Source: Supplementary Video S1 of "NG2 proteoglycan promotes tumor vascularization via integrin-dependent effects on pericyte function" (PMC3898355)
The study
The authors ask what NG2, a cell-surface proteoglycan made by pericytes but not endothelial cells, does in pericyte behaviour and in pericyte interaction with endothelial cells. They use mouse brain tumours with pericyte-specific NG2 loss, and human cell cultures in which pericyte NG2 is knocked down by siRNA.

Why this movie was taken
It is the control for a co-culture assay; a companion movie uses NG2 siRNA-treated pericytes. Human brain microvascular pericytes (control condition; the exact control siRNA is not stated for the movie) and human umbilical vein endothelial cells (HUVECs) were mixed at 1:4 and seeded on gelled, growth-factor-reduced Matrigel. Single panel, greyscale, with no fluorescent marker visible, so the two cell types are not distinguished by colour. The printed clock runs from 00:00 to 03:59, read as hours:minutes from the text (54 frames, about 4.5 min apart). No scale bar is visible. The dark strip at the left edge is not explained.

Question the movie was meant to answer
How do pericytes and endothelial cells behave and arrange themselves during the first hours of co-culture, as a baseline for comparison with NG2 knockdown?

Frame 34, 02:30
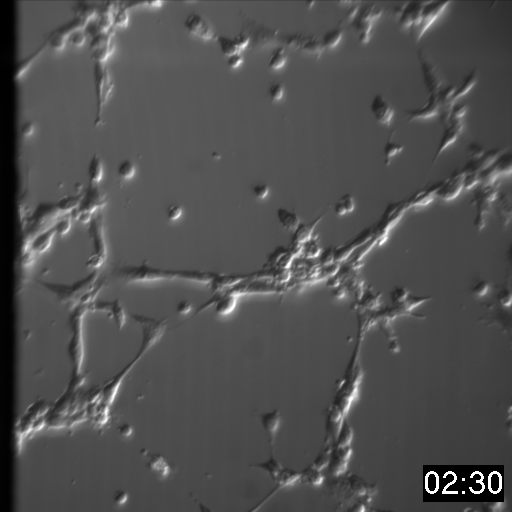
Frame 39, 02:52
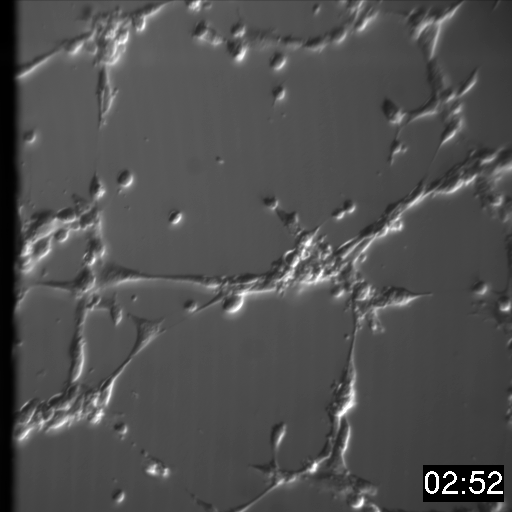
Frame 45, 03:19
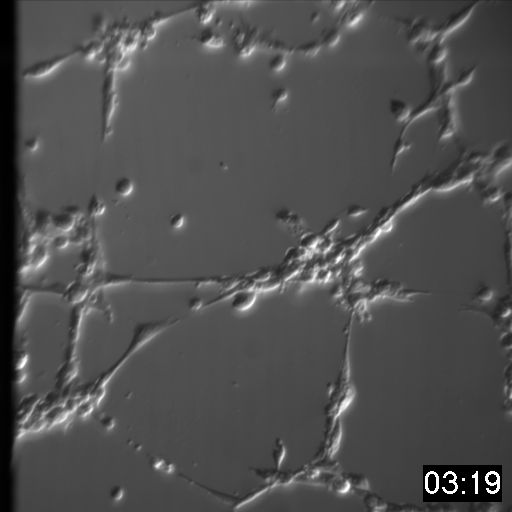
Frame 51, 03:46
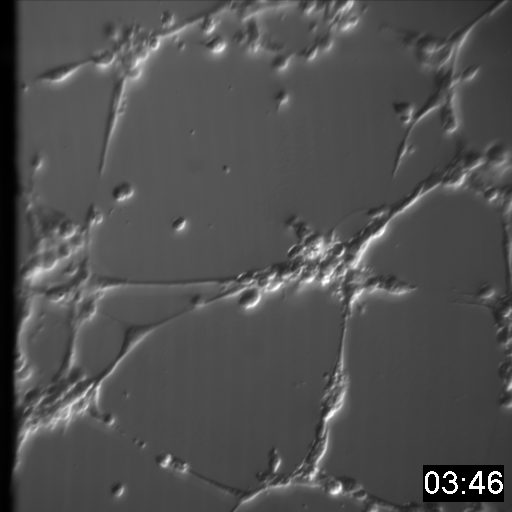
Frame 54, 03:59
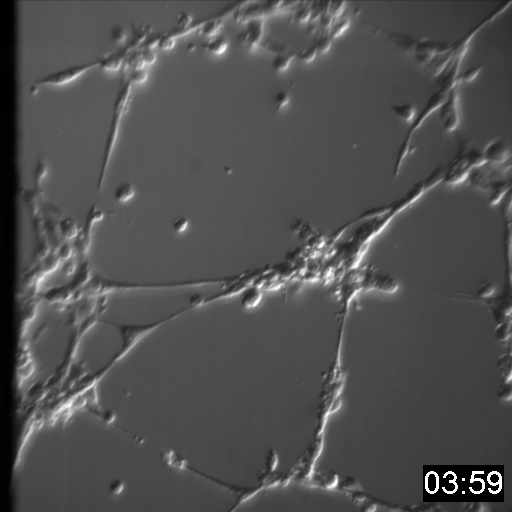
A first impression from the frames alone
The thread between the split cell's halves bows outward, then becomes a strand. Seen: after the halves separate, a fine thread still joins them. Around 03:37-03:50 it is a rounded arc bulging away from the cord, and by 03:59 it is a thicker, straighter second strand. A simple taut tether should be straight, so the bow does not fit the notes' account of tension everywhere. Inference: it could be a slack intercellular bridge left from division, a process adhering to the gel, or the free edge of a very thin sheet filling the space to the cord. If it is a bridge, a cytokinetic remnant may have become a network strand.

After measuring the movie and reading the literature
Curved link between split cells stays behind
In one cell that split in two, a faint curved link between the halves did not bulge outward: its middle kept pace with the surrounding gel while the right half moved ahead toward a cell cord, and it then drew in toward that cord over about 10 to 15 minutes.

This rests on one event in one movie. Three things it would need cannot be tested here: a membrane label, depth, and a pull or cut. No second event exists to compare.

A round body above the oblique cord keeps one outline until about 02:16, becomes two-lobed at 02:21 and then pulls apart. Of 16 bodies tracked here it is the only clear split in two, and none of 13 split in the NG2-knockdown movie at the times sampled. It looks like division, but sister identity is inferred.

A faint link joins the halves from frame 43 on, well above noise, and at frames 48-52 it is truly curved, its crest 3-6 px off a 29-37 px chord. So the first reader saw something real.

'Bows outward' is where the description fails. The link begins as a strap along the outer margin of both bodies. In frames 48-51 its middle stays within about 1 px of the surroundings, checked against nearby gel, a distant particle and a lone cell. Meanwhile the right half had moved several pixels per frame toward the cord. The bow is what remains when the ends leave and the middle does not. Outward changes of 0.4-2 px do appear in some traces, but they are near error and too small to make the bow. From frame 52 the middle shifts about 5-7 px inward relative to its surroundings; the rest of the raw shift is drift. The final strand is partly the right half itself, drawn out along the cord.

I favour a membrane link resting on or stuck to the gel, at about 0.5. Standing still does not prove sticking: a slack bridge could do the same, so I raised that rival to 0.15. A thin sheet's edge (0.2) is credible because leaf-like flaps stood beside this cell earlier. A gel crease is less likely, as the link ends on both bodies. A bow is therefore no evidence against tension nearby, since anchorage explains it, but anchorage is unproven.

The paper describes network formation only; Fig. 5's stills are too small to show the arc. Control pericytes do divide in its Fig. 3, but our cell's type is unknown.

The nearest opened paper, PMC6834294, shows cells and Matrigel moving together as narrow clusters retract. Thickening bridges after endothelial division and retraction fibres are also known. What is left is one unlabelled example of a link holding still between two separating halves. Nothing here bears on NG2.

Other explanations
1) Free edge of a very thin sheet (about 0.2). For: the early link is a strap; inner flank decays slowly; leaf-like flaps stood on the clump tip beside this cell in frames 10-32. Against: no interior plateau found, but the test is weak because this contrast hides a flat sheet.
2) Slack, unattached cytokinetic bridge (about 0.15, raised after). For: link continuous from the neck of a body that became two-lobed in one interval; a slack thread can also stand still. Against: begins as a marginal strap rather than on the axis. Note that an adhered link may also be of cytokinetic origin; that is untested.
3) Gel crease, tear edge or optical edge (about 0.1). For: keeps pace with the gel; Matrigel is torn and moved in this assay (PMC6834294). Against: it starts and ends on the two bodies and follows their margin.
4) New protrusion (under 0.05). Against: no growing tip; link present from frame 43.
5) Bodies were two adherent or overlapping cells, not sisters: cannot be excluded; one round outline for over 2 h argues against. This concerns origin and can be true with any of 1-4.

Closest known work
Nearest opened: PMC6834294 (passages). On Matrigel, cells and nearby gel co-move under contractility as holes enlarge; long narrow clusters break and retract. Same: co-motion of structure and gel, later draw-in to a cord. Differs: passages read describe no curved link between two separating bodies.
PMC4610218 (passages): dividing zebrafish endothelial cells stay joined by a thin cytoplasmic bridge that thickens and reconnects the daughters. Same: a link after division that becomes thicker. Differs: in vivo, labelled, no link left behind on a gel.
PMC11103717 (passages): retraction fibres at the rear of migrating cells, shaped by straight or turning paths. Same: material left behind a moving body. Differs: not a link between two bodies.
Abstracts only: PMC9786993, PMC6173884 and PMC11394577.
What is left as new: one unlabelled example of a link between two halves of a split body holding still on Matrigel as a bow before being drawn into a cord.

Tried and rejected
Ridge traces in frames 45-47, 51 and 54 left the visible arc, and 53 is partly misplaced; those lengths are not used as evidence. Interior versus exterior brightness and texture could not separate thread from sheet. First gel-shift windows 43-47, 44-48, 48-52 and 50-54 hit limits or had r of 0.31-0.43, so drift was re-measured against frame 48 with four references; the local patch at frame 53 gave a false match (r 0.31) and was dropped. The constant 0.7 px/frame correction of a check was too simple, since drift slowed at frames 49-50. Crossing traces jumped outward at frames 45-47 because the detector switched from body edge to arc, not because anything moved. Profiles of other thin links were not decisive. A curved outline at far left is the concave edge of a triangular cell. A patch at far right moved in another direction, so the drift is not purely stage motion, but its cause is not settled.

